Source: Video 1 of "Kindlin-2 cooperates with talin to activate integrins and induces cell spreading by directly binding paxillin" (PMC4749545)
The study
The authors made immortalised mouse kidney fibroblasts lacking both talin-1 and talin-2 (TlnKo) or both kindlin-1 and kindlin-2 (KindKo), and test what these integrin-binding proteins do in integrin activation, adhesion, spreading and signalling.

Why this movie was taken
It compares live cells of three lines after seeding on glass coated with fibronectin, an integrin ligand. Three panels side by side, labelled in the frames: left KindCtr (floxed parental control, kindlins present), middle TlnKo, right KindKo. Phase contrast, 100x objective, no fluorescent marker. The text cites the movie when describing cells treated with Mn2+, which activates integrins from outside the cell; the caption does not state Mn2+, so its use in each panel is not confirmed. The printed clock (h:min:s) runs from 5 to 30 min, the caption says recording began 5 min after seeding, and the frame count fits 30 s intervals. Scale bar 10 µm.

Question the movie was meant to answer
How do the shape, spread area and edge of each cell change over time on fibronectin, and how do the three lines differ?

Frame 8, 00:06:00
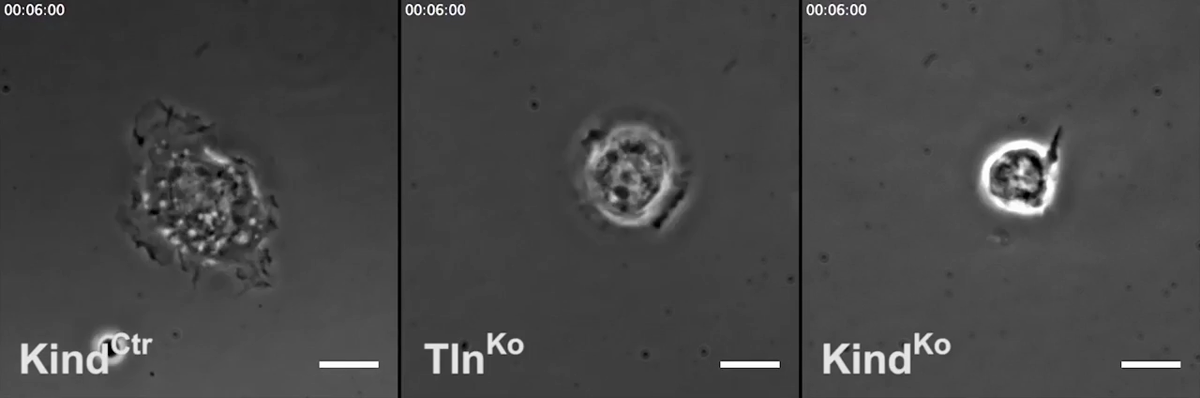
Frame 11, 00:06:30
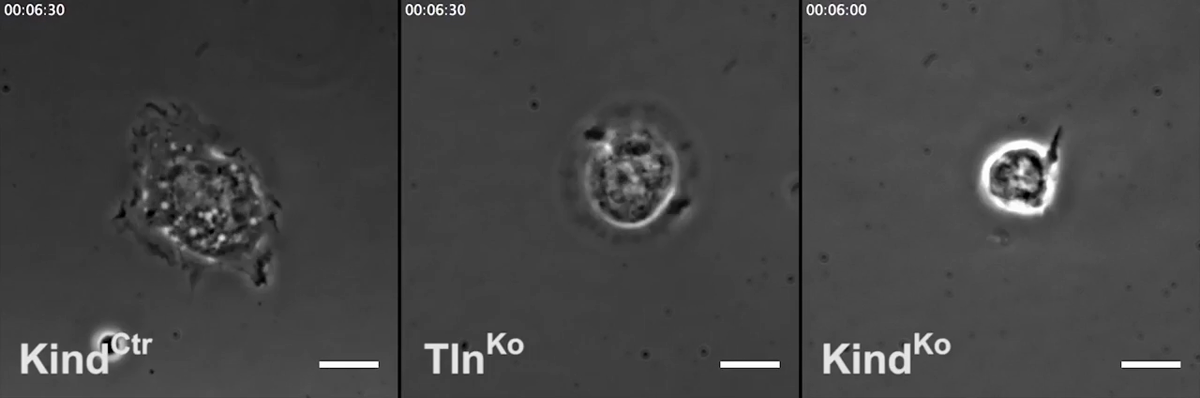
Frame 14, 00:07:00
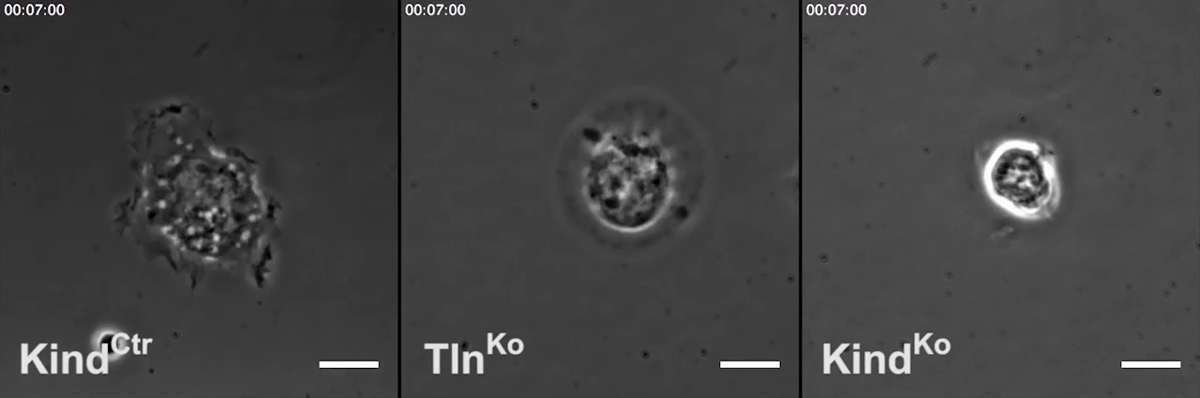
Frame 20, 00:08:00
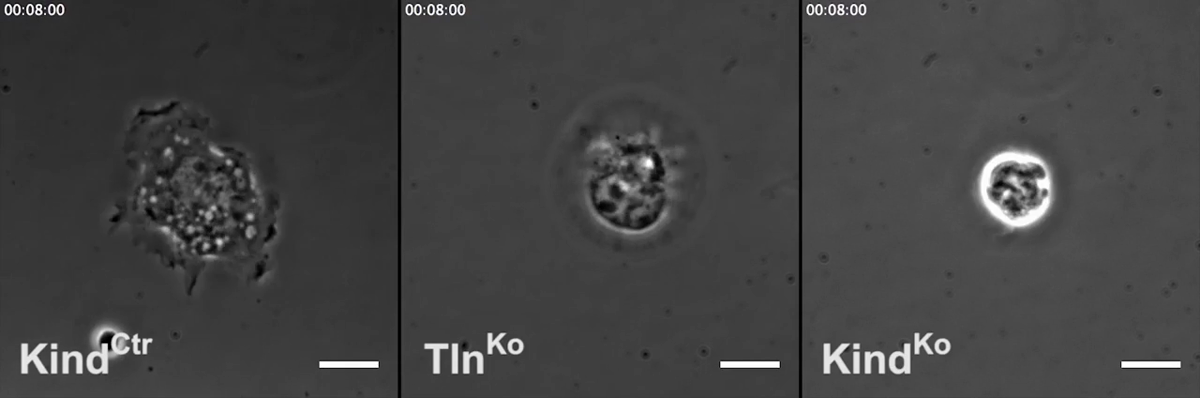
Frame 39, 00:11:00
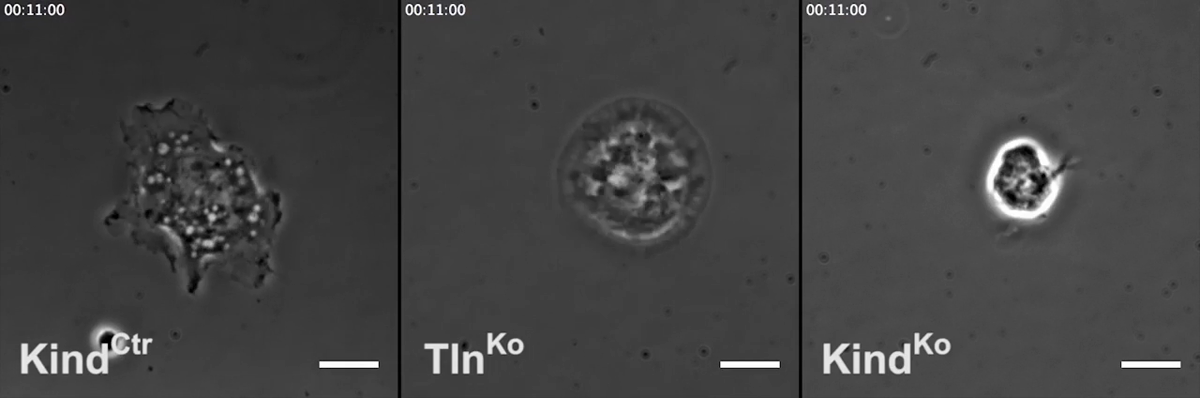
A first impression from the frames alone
Without talin the cell makes an almost circular skirt, holds it for minutes, then loses much of it within about one minute. Seen: a ribbed skirt surrounds the TlnKo cell from about 6 min, reaches about 27 µm by 7 min and stays near 26-28 µm until 11 min. It is about 20 µm by 12 min, with hair-like lines on the ground it left. The KindKo cell never makes a ring, and the control has an angular edge. Known: talin links integrins to actin; kindlin recruits partners such as paxillin that signal toward Rac. Inference: isotropic protrusion with some grip can occur without talin, perhaps through kindlin-dependent signalling, but the sheet bears little load. The several-minute hold before a sudden loss suggests a failure threshold or a delayed rise in contractility rather than a steady balance. Limits: one cell, Mn2+ not confirmed, and focus changes affect the early rim width.

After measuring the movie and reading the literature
Talin-less cell spreads round, then quickly collapses
In the one filmed mouse fibroblast without talin (1 of 1), the cell spread into a nearly round sheet, kept its outline for at least a minute and a half, and then lost about 40% of its area within about 1.5 minutes; the source paper already reports this spreading and collapse.

Not tested first: nothing in this file shows what holds or pulls the sheet. There is no contact imaging, no myosin or force readout, no second cell, and no statement that manganese was present in this recording.

What is seen, in 1 of 1 talin-deficient cell, agrees with the first reader. The cell forms a ribbed, nearly circular sheet 25 µm across at 7 min and 27.5 µm at 9 min. From 9 to 10.5 min five measures of area fall only 2-6%. Earlier, the edge is soft and then suddenly sharp, consistent with refocusing, so the last bit of growth is uncertain. By 11 min most measures are already down 8-13%, against 4% for one tracker; the hold is therefore shorter than the reader's four minutes can be shown to be. From 10.5 to 12 min the area falls 41%, and lines remain on the vacated ground. The filmed kindlin-deficient cell, sampled each minute, makes no ring.

The loss looks uneven. At 11.5 min the south rim is bright and thick while the north skirt is still flat. Edge distances also favour the south, but stage drift could mimic part of that, and I could not measure drift.

The source paper already says this. It reports rings in 37% of manganese-treated talin-deficient cells, says they detach and collapse, and cites this movie. Its figures place integrin, kindlin-2 and paxillin at the rim, and show that FAK inhibition reduces and FAK expression increases the spreading. A kindlin lacking its paxillin-binding domain spreads less well, and restoring talin or kindlin restores adhesions. So talin-independent protrusion through kindlin is well supported in the paper's cells; it is inferred for this one.

The trigger remains open. PMC2958305 summarises Zhang et al. 2008, which I could not read, as finding faster myosin-driven rearward flow without talin. Normal fibroblasts switch from low-force protrusion to contraction. Rising pull, spreading local failure, or a disturbance in this single recording would all fit. A steady outline does not rule out a moving balance, so the reader's threshold argument is plausible but not shown.

What is left as new is small: a time course and an uneven start in one cell. Filming many such cells with contact imaging, with and without blebbistatin, would test both.

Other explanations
1. Refocusing creates the ring or its loss. For: sharpness jump at 8:30-9:00. Against: the loss changes outline, rim brightness and leaves lines. About 3% for the collapse; it may well explain the final apparent growth.
2. Delayed rise in contractility. For: normal fibroblasts go from low-force protrusion to high-force periodic contraction (PMC2581916). Against: no force or myosin readout. About 40% as trigger.
3. Local loss of weak contacts that spreads under constant pull. For: south rim fails first. Against: n = 1, and contractility could also be uneven. About 40% as trigger; 2 and 3 can combine.
4. Mechanical disturbance (flow, stage movement). For: cannot be excluded in one cell; drift unmeasurable since every TlnKo speck that could be compared matched at least one other panel (11 of 11 outside the rest of the unshared area). Against: the paper describes detachment and collapse as what such cells do. About 15%.
5. Residual talin. Against: talin-1 deleted on a talin-2-null background. Under 5%.

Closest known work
Nearest opened: PMC4749545, the source: same movie, same ring and collapse, same kindlin-paxillin-FAK explanation. Left as new: only the timing and the uneven start, in one cell.
PMC2958305 (opened): talin1-depleted endothelial cells start to spread but cannot maintain it, over an hour or more, often becoming branched; it also summarises Zhang et al. 2008.
Zhang et al. 2008 (tried, not readable): talin-depleted fibroblasts spread isotropically on fibronectin, then round up, without Mn2+; known to me only through the source and PMC2958305.
PMC2581916 (opened): normal isotropic spreading followed by contraction; no collapse.
PMC2684528 (opened): Nudel-depleted cells with active Rac1 extend protrusions that retract within minutes for lack of attachment; different protein.
PMC10198623 and PMC9016114 (opened): reviews citing the source. PMC4686655 (opened): talin mutants, no ring collapse in the passages returned. PMC5674885 (tried, not readable).

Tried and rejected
Specks as focus or drift gauge: rejected. One pattern, fixed in position, recurs at consistent offsets between panels; matches are incomplete in the KindKo panel, so 'dirt in the optics' is likely, not proven. A speck that settled later, from about 16:00, is too late to test drift at the collapse. My earlier claim of a hold within 4% to 11:00 is withdrawn: other measures show 8-13% loss by then. Call-18 edge finder: erratic, discarded. Call-23 contour at 11:30: locked onto the inner edge, discarded. Call-4 texture area: biased by halo.

